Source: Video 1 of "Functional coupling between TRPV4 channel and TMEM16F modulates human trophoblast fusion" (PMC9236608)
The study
The authors use BeWo cells, a human placental choriocarcinoma trophoblast line, to ask how TMEM16F is switched on. TMEM16F is a calcium-activated scramblase, a protein that can move phospholipids such as phosphatidylserine (PS) between the inner and outer leaflets of the plasma membrane. They test the calcium-permeable channel TRPV4 as a possible calcium source, using drugs, gene silencing, imaging and patch clamp.

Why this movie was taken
It shows wild-type BeWo cells treated with 20 nM GSK101 (GSK1016790A), a TRPV4 agonist; a companion movie shows TMEM16F knockout cells. Green is Calbryte 520, a dye loaded into the cells that brightens when intracellular calcium rises. Red is fluorescent Annexin V (AnV-CF594) in the bath, which binds PS exposed on the cell surface. Single panel, confocal, one image every 5 s; the printed clock runs from 00:00:00 to 00:09:55. The methods describe 50 s of imaging before stimulation, but the moment of drug addition is not marked in the frames shown. Scale bar 20 µm.

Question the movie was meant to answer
Do intracellular calcium, surface PS and cell shape change after the agonist is given, and if so when and where?

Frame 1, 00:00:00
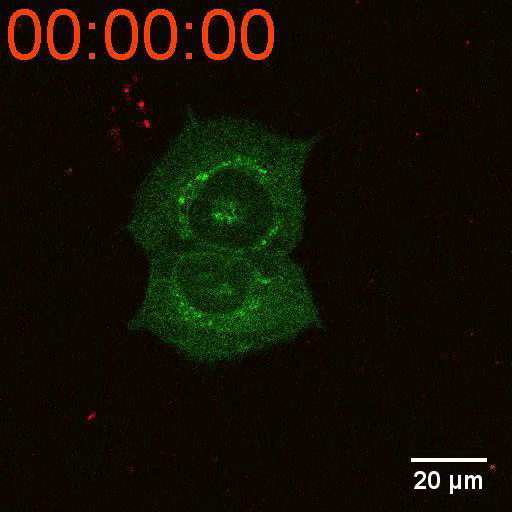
Two neighbouring BeWo trophoblasts are at rest, with low cytosolic calcium and their phosphatidylserine (PS) apparently still on the inner leaflet. In resting cells generally, pumps hold cytosolic calcium near 100 nM against millimolar calcium outside, while ATP-driven flippases keep PS facing the cytosol. TMEM16F can undo that asymmetry: when calcium opens it, lipids slide down their gradients between leaflets and PS appears outside. In trophoblasts, exposed PS is linked to the cell fusion that builds the placental syncytium. The experiment asks whether opening TRPV4 with GSK101 admits enough calcium to switch on TMEM16F.

Calbryte 520 is dim and fairly even through the cytoplasm of both cells, which fits low calcium and no local influx. The brighter granules around each nucleus, and the patches within it that are probably nucleoli, more likely reflect dye trapped or bound there than calcium signals, though calcium-rich organelles could contribute. Annexin V outlines neither cell; its few specks lie mostly off them, so they don't report PS on these membranes. Both cells are flat, spread and drawn into pointed corners, probably adhesion sites, with no blebs or swelling. This is the baseline, before any visible response to the agonist.

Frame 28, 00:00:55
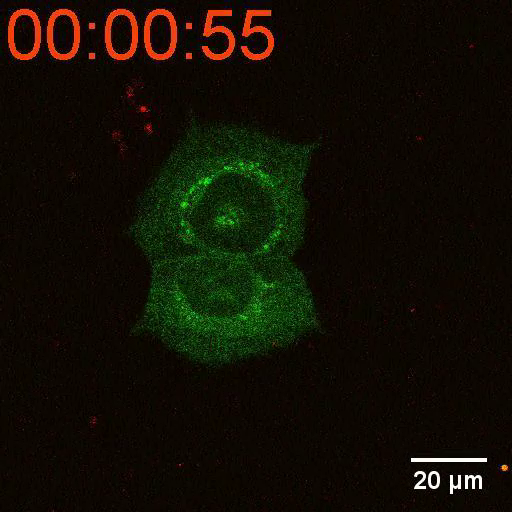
Both trophoblasts stay at rest for these 55 s, holding cytosolic calcium low and keeping PS off their outer surface. Calbryte 520 is flat to within about 10-15% in both cells, with no wave or local flash, so TRPV4 and any other calcium entry routes are probably close to balanced by the pumps and exchangers that remove calcium. Annexin V still labels neither cell's edge, which means the probe was in reach throughout without finding detectable PS. The cells keep their spread shape and pointed corners.

At 00:00:50 cells and off-cell specks jump together by about 1.3 µm and the lower cell's perinuclear granules blur, while cytoplasmic dye does not rise in either cell at 00:00:50 or 00:00:55. The jump falls at the end of the 50 s baseline given in the methods, so it could be the agonist being added, with calcium not yet responding 5 s later. The steady baseline makes any later rise easier to attribute to the agonist rather than to spontaneous calcium activity.

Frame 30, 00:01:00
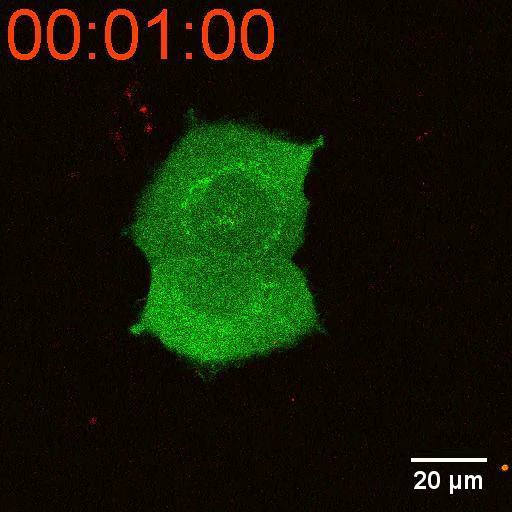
Calcium floods both trophoblasts within a single 5 s interval. Calbryte 520 brightens roughly threefold through the cytoplasm (about 2.5-3.8 times), most strongly at the lower cell's outer margin. The nuclei rise in the same interval by about 2.5-3 times, so calcium probably reaches them quickly through nuclear pores. The timing fits GSK101 opening TRPV4 and letting calcium in faster than the pumps can clear it. Release from the ER may add to this, and dye alone cannot separate the two. The rise is already cell-wide, so the frames cannot show where it began.

The perinuclear granules now barely stand out from the cytoplasm, which supports trapped or bound dye.

Annexin V still labels neither cell's edge, so calcium has risen before any detectable PS exposure. The cell bodies keep their shape without blebs; the fine edge processes are probably existing ones made visible by brighter dye.

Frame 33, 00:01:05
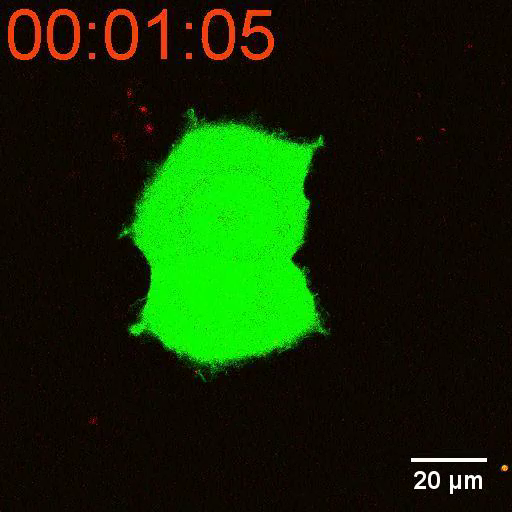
Calcium entry still far outpaces removal, and both trophoblasts climb steeply in these 5 s. The rise at 00:01:00, which I called a flood, was only its early phase. Calbryte 520 now saturates the image in almost all of both cells, so the peak and any remaining difference between the cells are hidden. The acceleration probably reflects more TRPV4 channels opening as GSK101 arrives; in other cells calcium can also potentiate TRPV4 and trigger ER release, either of which could contribute here.

The nuclei have caught up with the cytoplasm, as expected if calcium equilibrates through nuclear pores. In the upper cell, the perinuclear ring and probable nucleolus, once brighter than their surroundings, are now slightly dimmer, so their dye does not follow cytosolic calcium.

Annexin V still outlines neither cell, and their shape holds. Calcium therefore leads detectable PS exposure by at least 5 s; scramblase activation, PS build-up or Annexin binding could account for the delay.

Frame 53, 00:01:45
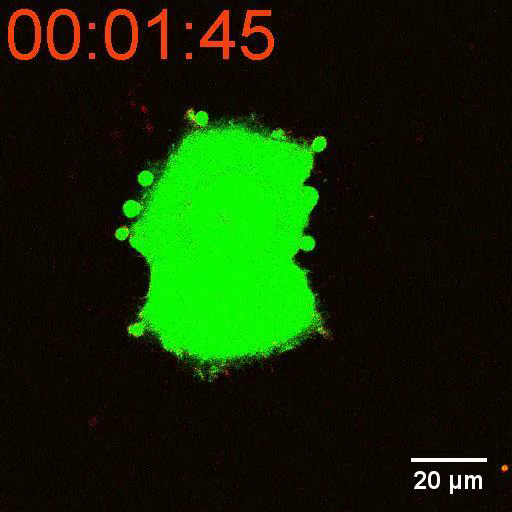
Sustained high calcium now drives two surface responses, blebbing and the first PS exposure. Calbryte 520 stays saturated, so calcium remains high, though any partial decline would be hidden. Tiny buds appear on the upper cell about 15 s after the calcium rise and swell steadily into dye-filled spheres about 3-5 µm wide, while the lower cell shows mainly one, at a corner. Cytosol is probably being pushed out where membrane has detached from the actin cortex; calcium could promote this through myosin contraction, calpain or PIP2 loss. No bleb visibly retracts, so the cortex has not yet reassembled to pull them back.

Annexin V appears just as early: faintly at 00:01:10 and clearly by 00:01:15 on single fine processes at each cell's edge, then on corners and the small blebs that grow there. This fits calcium-activated scrambling by TMEM16F, but needs the knockout for proof. The corner blebs are already partly outlined, while the rounder blebs along the flanks are almost bare, so PS exposure is patchy. Blebbing and visible PS therefore start within about 5 s of each other, and the movie gives neither a clear lead.

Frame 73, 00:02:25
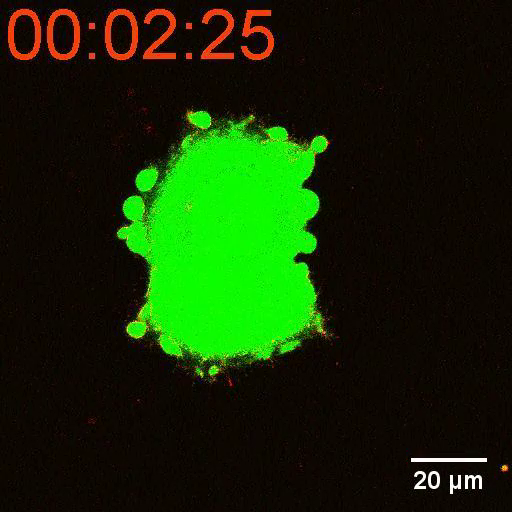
Blebbing spreads from the upper trophoblast to the lower one while surface PS nearly triples, so the surface response keeps building under sustained calcium. Calbryte 520 remains saturated in the cells and blebs, showing that calcium is still high but not whether influx is changing. The upper cell's existing blebs widen, mostly to 5-6 µm and mainly before about 00:02:10, and then slow, perhaps as pressure falls or membrane supply limits them. The lower cell adds buds beside the junction and along its free edge. One small corner bleb shrinks as a broader bulge swells beside it, possibly by sharing cytosol; the others persist, so cortex repair still appears weak.

The upper cell's thick body draws inward, leaving a dimmer fringe behind the blebs, probably through contraction or loss of adhesion. Annexin V now outlines the corner blebs almost completely and much of the lower cell's margin, consistent with continuing TMEM16F scrambling. It also marks a small patch within the upper cell's outline from about 00:02:00, possibly a fold of surface membrane. The larger flank blebs stay mostly unlabelled, so swelling and detectable PS exposure are not tightly matched.

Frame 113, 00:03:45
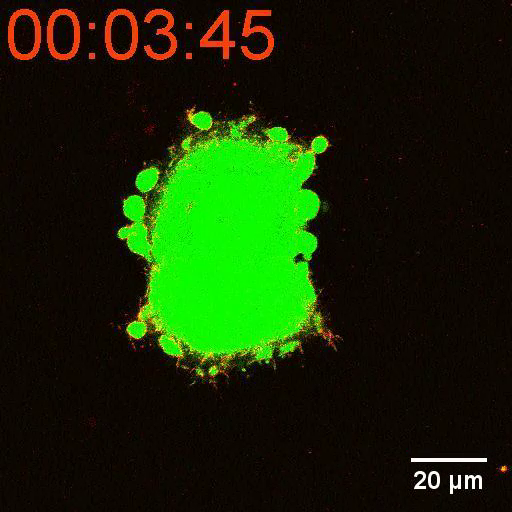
PS exposure now becomes the main change: it builds steadily on both trophoblasts, and at its fastest, while bleb growth has nearly stopped. Annexin V rises about 2.5-fold over the interval, along the upper cell's margin, at bleb bases and on the lower cell's corners and free edge, where fine processes now stand out. It also begins to spread over the flank blebs, whose rims were mostly bare at 00:02:25 and are now labelled over roughly a third to three quarters of their length. This fits TMEM16F continuing to scramble under sustained calcium, possibly helped by calcium inhibiting the flippases that return PS inward, though slow Annexin binding could also contribute. Thin processes pack much membrane into little volume, so strong labelling there need not mean more scrambling.

The blebs neither enlarge much nor retract, as if pressure and membrane tension nearly balance without a rebuilt, contractile cortex. Both thick cell bodies draw in by perhaps 1-2 µm, so some labelled processes are probably retraction fibres still attached to the substrate. Calbryte 520 remains saturated in cells and blebs, arguing against gross membrane rupture letting Annexin V reach inner-leaflet PS, though partial dye loss would be hidden.

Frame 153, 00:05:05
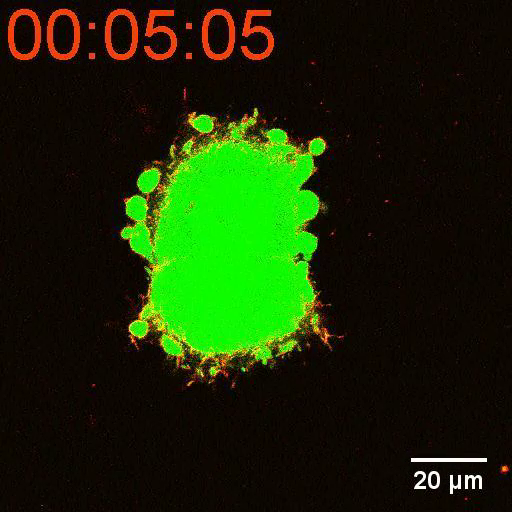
PS exposure keeps spreading on both trophoblasts, with no sign of a plateau, while the blebs hold their size. Annexin V strengthens along the upper cell's margin and at bleb bases, and most clearly on the lower cell's corner and free-edge processes. Continued scrambling, probably by TMEM16F, would explain this, with slow Annexin binding also possible. The flank blebs are catching up: most of each free rim, about two thirds to nine tenths, is now outlined, though more weakly than the margins or the corner blebs. PS therefore reaches the large swellings too, about two minutes behind the margin.

Several blebs move inward with the cells by about 0.5-1 µm, suggesting slow contraction or loss of adhesion rather than bleb retraction. A thin Annexin-labelled strand beyond the upper cell, visible from about 00:04:25, could be a retraction fibre, but its attachment is unclear.

Annexin V also appears at both outer ends of the contact between the cells, while its middle stays unlabelled. This fits the probe or exposed PS entering the cleft from its open edges. Calbryte 520 stays near saturation, though the upper cell shows more unsaturated pixels, which could mean a small calcium decline, dye loss or bleaching, or thinning there.

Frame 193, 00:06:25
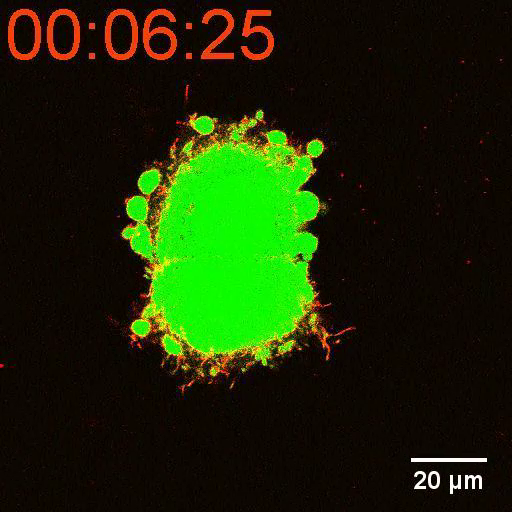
PS exposure keeps building on both trophoblasts and now advances inward along their contact, while bleb growth remains stalled. Annexin V strengthens around the upper cell's margin and bleb bases, and the line along the junction lengthens from both outer ends, leaving only its middle barely above background. This suggests that the probe reaches PS by working into the narrow cleft, or that membrane folded over it is labelled. The persistence of the contact gives no sign that the cells have fused. Annexin V now outlines nearly the whole rim of most flank blebs, so PS exposure covers blebs as well as margins.

At the lower cell's outer corner, labelled processes reach about 3 µm farther out, one within about 10 s near 00:05:30 and another by about 00:05:50. Such abrupt appearance suggests existing retraction fibres swinging or coming into focus, though true extension is possible. One fine process on the upper cell rounds into a small bead at its tip, perhaps as its cortex weakens. Calbryte 520 stays near saturation, so calcium remains high enough to sustain scrambling, probably by TMEM16F.

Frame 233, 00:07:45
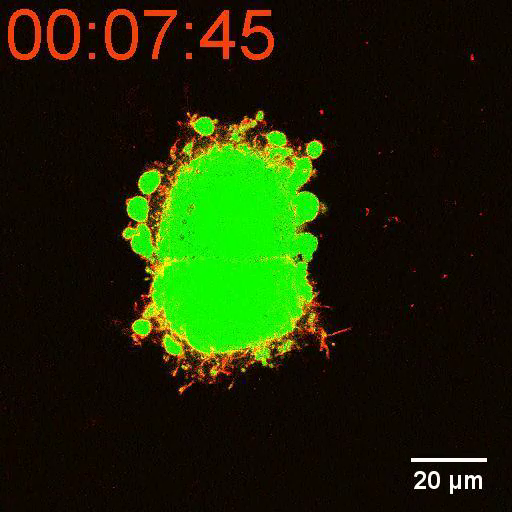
PS exposure continues to build on both trophoblasts, now mostly deepening on surface already labelled, while the contact still gains new label. Annexin V thickens around both cell margins and advances farther along their contact, where the middle now rises above background, so the cells still look separate. Most bleb rims are labelled all the way round, with the bleb nearest the contact still incomplete; PS reached the flank blebs later than the margins, but it did reach them. TMEM16F scrambling under sustained calcium still fits, with slow probe binding also contributing.

The blebs neither grow nor retract, so pressure and membrane tension remain close to balance without evident cortex repair. At the lower cell's outer corner the processes shift and shorten slightly, making true extension at 00:06:25 less likely. The strand beyond the upper cell fades after about 00:07:05, probably by leaving focus or detaching, not by losing PS. Calbryte 520 stays near saturation, apart from small dim spots in the upper cell that are probably organelles excluding dye, so calcium remains high.

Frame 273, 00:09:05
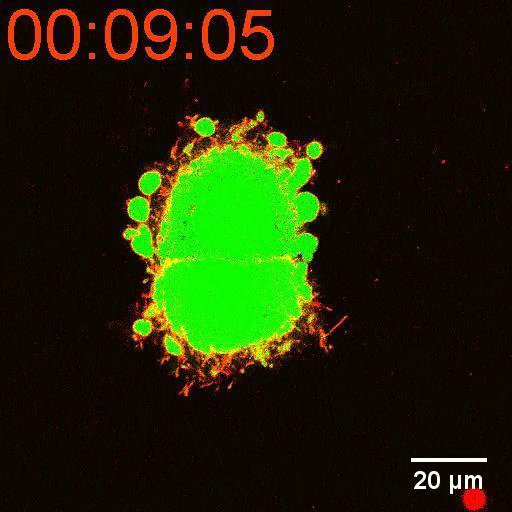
PS exposure is still rising eight minutes after calcium first rose, and it deepens at sites that were already labelled. Annexin V gains slowly along both margins and strengthens around the bleb rims, most of which are already outlined. Along the contact, the labelled stretches growing in from each end now meet, so the line is nearly continuous and the two cells still look unfused. Scrambling, probably by TMEM16F, therefore seems sustained rather than a brief burst, although Annexin V still binding to PS exposed earlier would look similar.

The blebs hold their size, with no sign of cortex-driven retraction. At the lower cell's outer corner, one fine process swings steadily, by about 25 degrees over these 80 s. Its outer end is therefore probably free, so my reading of it as an attached retraction fibre no longer holds for that strand.

Calbryte 520 stays saturated in the blebs and cell centres, so calcium remains high. More pixels fall below saturation around the upper cell's periphery, which could reflect thinning, bleaching, slow dye loss or a modest calcium decline.

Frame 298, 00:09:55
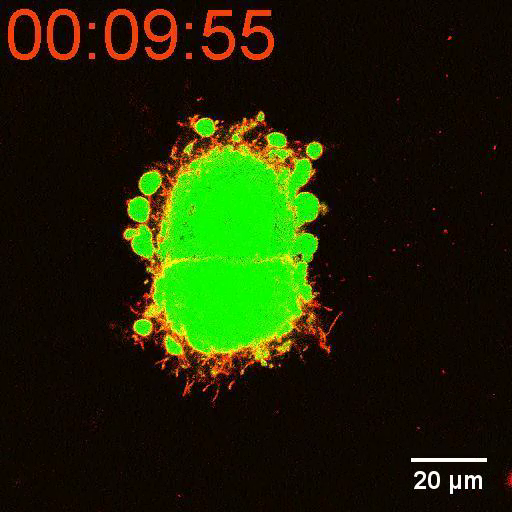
PS exposure keeps deepening in these last 50 s, though more slowly, and neither trophoblast begins to recover. Annexin V gains about 7%, at roughly half the pace of the third minute, with the contact line still separating the two cells. With no clear plateau nine minutes after calcium rose, scrambling, probably by TMEM16F, still seems to outpace PS return, though slow probe binding remains possible; the slowing could mean that exposed PS is approaching its limit, or that the brightest pixels now saturate.

The blebs hold their size and place, so the cortex still shows no sign of pulling them back. The swinging process at the lower cell's outer corner now curves as well, supporting a flexible, free-ended strand. Calbryte 520 stays mostly saturated. The upper cell's speckled periphery broadens slightly, perhaps partly from Annexin V on sloping membrane rather than falling calcium.

Across the movie, calcium rises first, and blebs and Annexin V both appear about 10-15 s later; Annexin V then builds for minutes. That order fits calcium driving both responses; assigning scrambling to TMEM16F needs the knockout.

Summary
TRPV4 and TMEM16F form a possible two-step system: TRPV4 admits calcium, and calcium opens TMEM16F, which lets PS reach the outer leaflet. Both trophoblasts rest until 00:00:55, with dim Calbryte 520 and no Annexin V at their edges. Calcium rises about threefold in dye signal through both cells at 00:01:00, and Calbryte saturates by 00:01:05. Blebs bud and Annexin V first appears on fine processes within about 10-15 s of the rise. The blebs probably form where membrane leaves the actin cortex; they largely stop growing by about 00:02:25 and persist without general retraction. The thick cell bodies draw inward by a few micrometres. Annexin V builds fastest between 00:02:25 and 00:03:45. It covers margins and corner blebs first, flank bleb rims by about 00:05:05-00:06:25, and the cell contact from both ends inward, nearly continuous by 00:09:05. It is still rising, more slowly, at 00:09:55, while Calbryte stays mostly saturated. Continued scrambling with weak PS return would explain this, although slow Annexin binding may contribute. Neither cell recovers, and the labelled contact gives no sign of fusion.

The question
Yes, all three change, and the movie shows their order and place clearly. Calcium rises cell-wide between 00:00:55 and 00:01:05; blebs and surface PS both become detectable at about 00:01:10-00:01:15, too close to rank. PS then accumulates at processes, margins, blebs and the contact (00:03:45, 00:06:25, 00:09:55).

The cause is answered only partly. Drug addition is unmarked; a jolt of the whole field at 00:00:50 may be it, which would put calcium about 10 s later. Saturation hides the calcium peak and any partial decline, and entry cannot be separated from ER release. This movie alone cannot assign calcium entry to TRPV4 or scrambling to TMEM16F. In the companion knockout movie, calcium also rises, from about 00:00:50, but the cell gains no Annexin V outline and no blebs in ten minutes. That supports TMEM16F for PS exposure, although it is one rounder cell. Its unsaturated dye falls by nearly half after peaking, so a similar decline could be hidden here. The TRPV4 step still needs block or silencing. This movie shows only two cells.

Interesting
1. Blebs persist for over eight minutes. In other cells, blebs expand for about 10-30 s and retract over 1-2 min as a cortex reforms [PMC4632591], and calcium falls in retracting blebs [PMC7817837]. Sustained calcium may prevent cortex repair. The persistence is clear; the cause is a guess. Image F-actin and myosin, then chelate calcium or wash out the agonist and look for retraction.

2. PS covers corner blebs and cell margins about two minutes before the larger flank blebs, which then become fully outlined too. Flank blebs may start with fewer scramblases or less PS, or dilute it while swelling, and folded membrane could exaggerate the contrast. I am fairly sure of the pattern, not the cause. Image tagged TMEM16F and a membrane dye, and normalise Annexin V to membrane area.

3. Blebs and PS start together here, and the single knockout cell shows neither despite its calcium rise. In Jurkat T cells, TMEM16F activation expands the surface membrane, and cells lacking it take membrane in instead [PMC6345885]. TMEM16F may therefore help supply or loosen membrane for blebs, rather than calcium acting on the cortex alone. My confidence is low, with three cells of different shape. Count blebs in many spread wild-type and knockout cells at matched calcium.

